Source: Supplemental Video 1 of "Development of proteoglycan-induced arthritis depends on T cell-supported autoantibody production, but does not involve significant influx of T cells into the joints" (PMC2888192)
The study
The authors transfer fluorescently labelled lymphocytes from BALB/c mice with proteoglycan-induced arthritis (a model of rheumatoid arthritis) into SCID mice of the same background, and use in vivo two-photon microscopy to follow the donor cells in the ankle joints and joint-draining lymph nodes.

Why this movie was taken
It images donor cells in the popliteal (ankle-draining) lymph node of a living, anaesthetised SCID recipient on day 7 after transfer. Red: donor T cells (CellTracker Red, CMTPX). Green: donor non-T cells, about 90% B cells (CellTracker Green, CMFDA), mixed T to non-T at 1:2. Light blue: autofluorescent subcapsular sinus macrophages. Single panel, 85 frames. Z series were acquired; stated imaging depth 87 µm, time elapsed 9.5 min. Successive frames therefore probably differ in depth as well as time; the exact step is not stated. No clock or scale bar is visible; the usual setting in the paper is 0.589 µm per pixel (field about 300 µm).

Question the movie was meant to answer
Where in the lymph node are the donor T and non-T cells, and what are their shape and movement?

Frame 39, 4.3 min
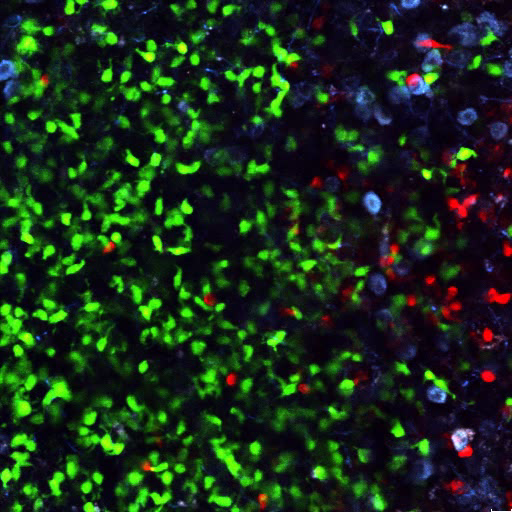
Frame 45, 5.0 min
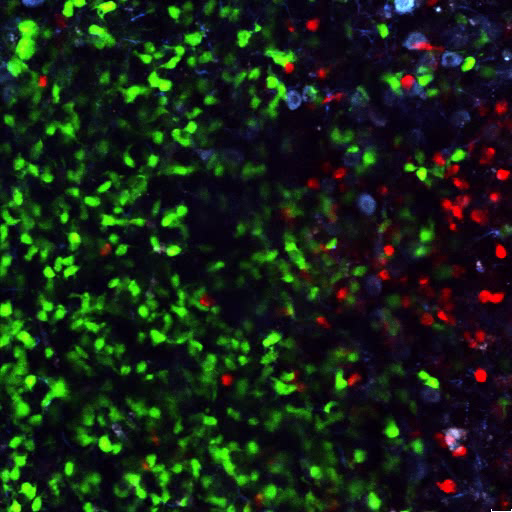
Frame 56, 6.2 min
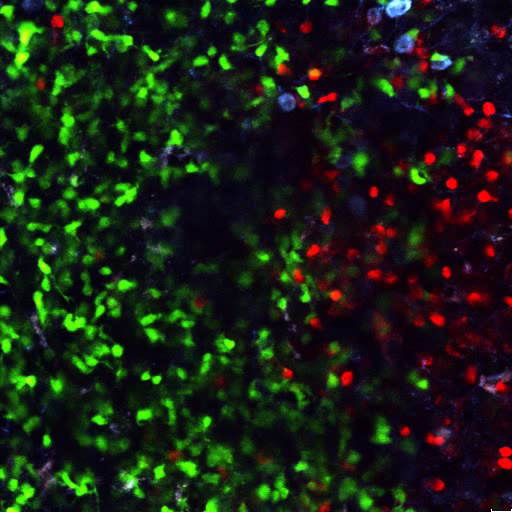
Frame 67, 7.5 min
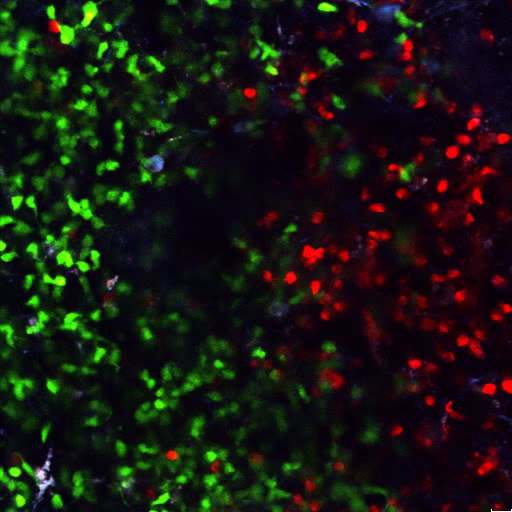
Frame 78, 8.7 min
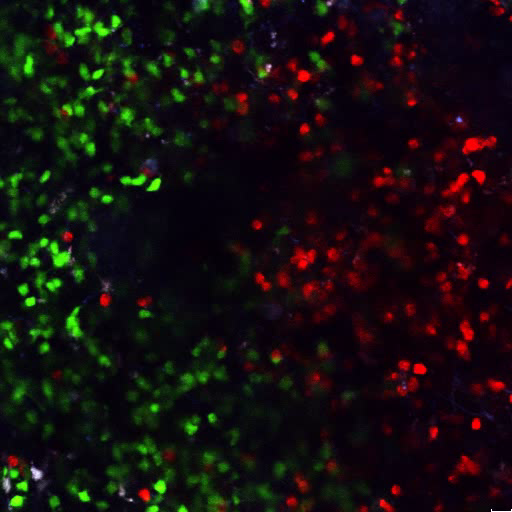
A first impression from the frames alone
A growing unlabelled gap separates the two lymphocyte territories and may hold cells the dyes cannot show. Frames: donor lymphocytes thin out around a central space that widens with depth and ends with T cells on one side and non-T cells on the other. A faint diffuse haze remains inside it in late frames. Earlier (about frames 10-23), non-T cells are also sparse beneath the central macrophage cluster, so the gap may continue a column that starts near the sinus. Knowledge: CMFDA is diluted by division, so a proliferating B-cell focus would look empty. Inference: it could be a vessel, lymph sinus or stroma, unlabelled host cells, a dividing donor focus, or a shadow from dense cells above. The dividing-focus reading would matter most, because it would place an early response at the T-B border.

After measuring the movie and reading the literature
A donor-free pocket deep in one node
Deep in one lymph node the movie passes through a pocket about 50 to 75 µm wide with almost no dyed donor cells, but it widens with depth rather than time, and nothing shows what fills it.

What fills this gap cannot be tested here. There is one node, one series, no second angle and no label for vessels, sinuses, stroma, host cells or division. What can be tested is whether the gap exists.

The movie is best read as one optical descent. Frames lose similarity smoothly, and 87 µm over 85 frames is about 1 µm per frame, inside the paper's step range. The gap is therefore wider lower down, and there is no evidence that it grows in time.

In all 4 sampled frames from f63 to f85, the largest space empty of both dyes is 49-63 µm across (60-75 µm at a stricter threshold). Only 0-2 of 100 density-matched scatters match it. These frames overlap in one series, so they are not four independent cases. At f55 the evidence is weak (8 and 6 of 100), and at f39-f47 the holes are ordinary. The stated start, and a column rising to the sinus, are not supported. My first null was too lenient because it counted some cells twice; this one replaces it.

Separation of T and non-T cells is partial. At f79, 5 of 52 T cells across the middle strips lie within 12 µm of a non-T cell, against 12 of 28 in two strips above and below, but a further strip gives 1 of 8.

Shadow from dense cells above is unlikely: overlying signal is not higher over the gap, blue background is retained and bright T cells sit at the edge. Against this, the core has the lowest red background and green dims strongly with depth, so local optical loss stays open.

The green haze fades at three gap sites about as fast as green fades at two sites where B cells end above the T zone, so blur from above suffices. A faint blue haze is unexplained.

A dividing focus predicts dim, sharp cells towards the gap. Of 8 cells within 50 px of its axis, 3 were dim and sharp, against 3 of 120 far away. That leans towards the prediction, but the number is tiny and edge dimming predicts it too; at 50-75 px it was 1 of 27, and the overall trend is opposite.

The paper reports B cells above and T cells below, with no gap, and its day-12 still shows the areas touching. The nearest paper I opened already notes that unlabelled cells leave apparent voids; venules, sinuses and stroma could occupy one. What remains new is the place and size of one pocket. Host structure or unfilled tissue is my best guess, about 60%.

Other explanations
1) Local optical loss or depth dimming as the main cause, about 20%. For: mean green falls from 52 to 12 from f19 to f85, and red background in the core is 4-6 against 7-8 in the B zone and 13-21 in the T zone. Against: retained blue background, no denser overburden, bright T cells at the edge at the same depth. Blue may carry codec or crosstalk effects, so this is not excluded.
2) Dividing donor focus with diluted dye, about 7%. Predicts dim sharp cells grading into the gap. Within 30 px of the axis, 1 of 1 cell was dim and sharp; at 30-50 px, 2 of 7 (median peak 148); at 50-75 px, 1 of 27; at 75-110 px, 5 of 48; beyond, 3 of 120 (median 177). The nearest bins lean towards the prediction, but 8 cells are too few and edge blur or dimming would do the same. The overall trend runs the other way (Spearman of peak against distance -0.14). Fully diluted cells would be invisible. The paper says the frequency of visible cells did not seem to fall over 18 days, which does not exclude a local subset.
3) Unlabelled host leukocytes packed in the gap, about 7%: untested.
4) Chance thinning among sparse cells, about 5%: covers f39-f55, but 0-2 of 100 simulations at f63-f85. The same series is sampled four times, so these are not independent.
5) Splice, drift or saturation: no repeats, smooth drift, at most 1.1% saturated green pixels in sampled frames. About 1%.

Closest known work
Nearest: PMC8341626 (opened by passages), which says unlabelled cells are invisible so labelled cells look isolated, and fills the space with tracer in mouse popliteal node. Same limitation; it does not describe a gap at the T-B border in the passages read. Left as new: only the location and size of one such pocket in a reconstituted SCID node. Others opened by passages: PMC6922347, conduits, vessels, cortical sinuses and about 30 µm follicular reservoirs able to occupy such a space, in fixed nodes without donor cells; PMC9715433, popliteal venules imaged at 40-70 µm depth, a matching depth but narrow perivascular channels; PMC6070335, unlabelled germinal-centre clones making follicles go dark, with genetic reporters; PMC3794863, T-zone stromal cells persisting in RAG2-deficient mice.

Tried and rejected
Growth over time (depth series). Tissue pulling apart (drift convergent). Dense overburden shadow. First null: double-counted red bleed, replaced by a check, which moved the secure onset from f55 to f63. First largest-hole measure: no null. Correlating the f67 haze with other layers: peaks at adjacent layers and declines both ways, uninformative; replaced by the tail-decay comparison with a T-zone positive control. Single-cell axial width: median 33 frames, inflated by stacked neighbours, not used. Left unexplained: a faint blue haze in the left lobe (20th percentile 20 at f61, 12 at f85, above neighbours), possibly blur from bright host cells, autofluorescence or codec effects.

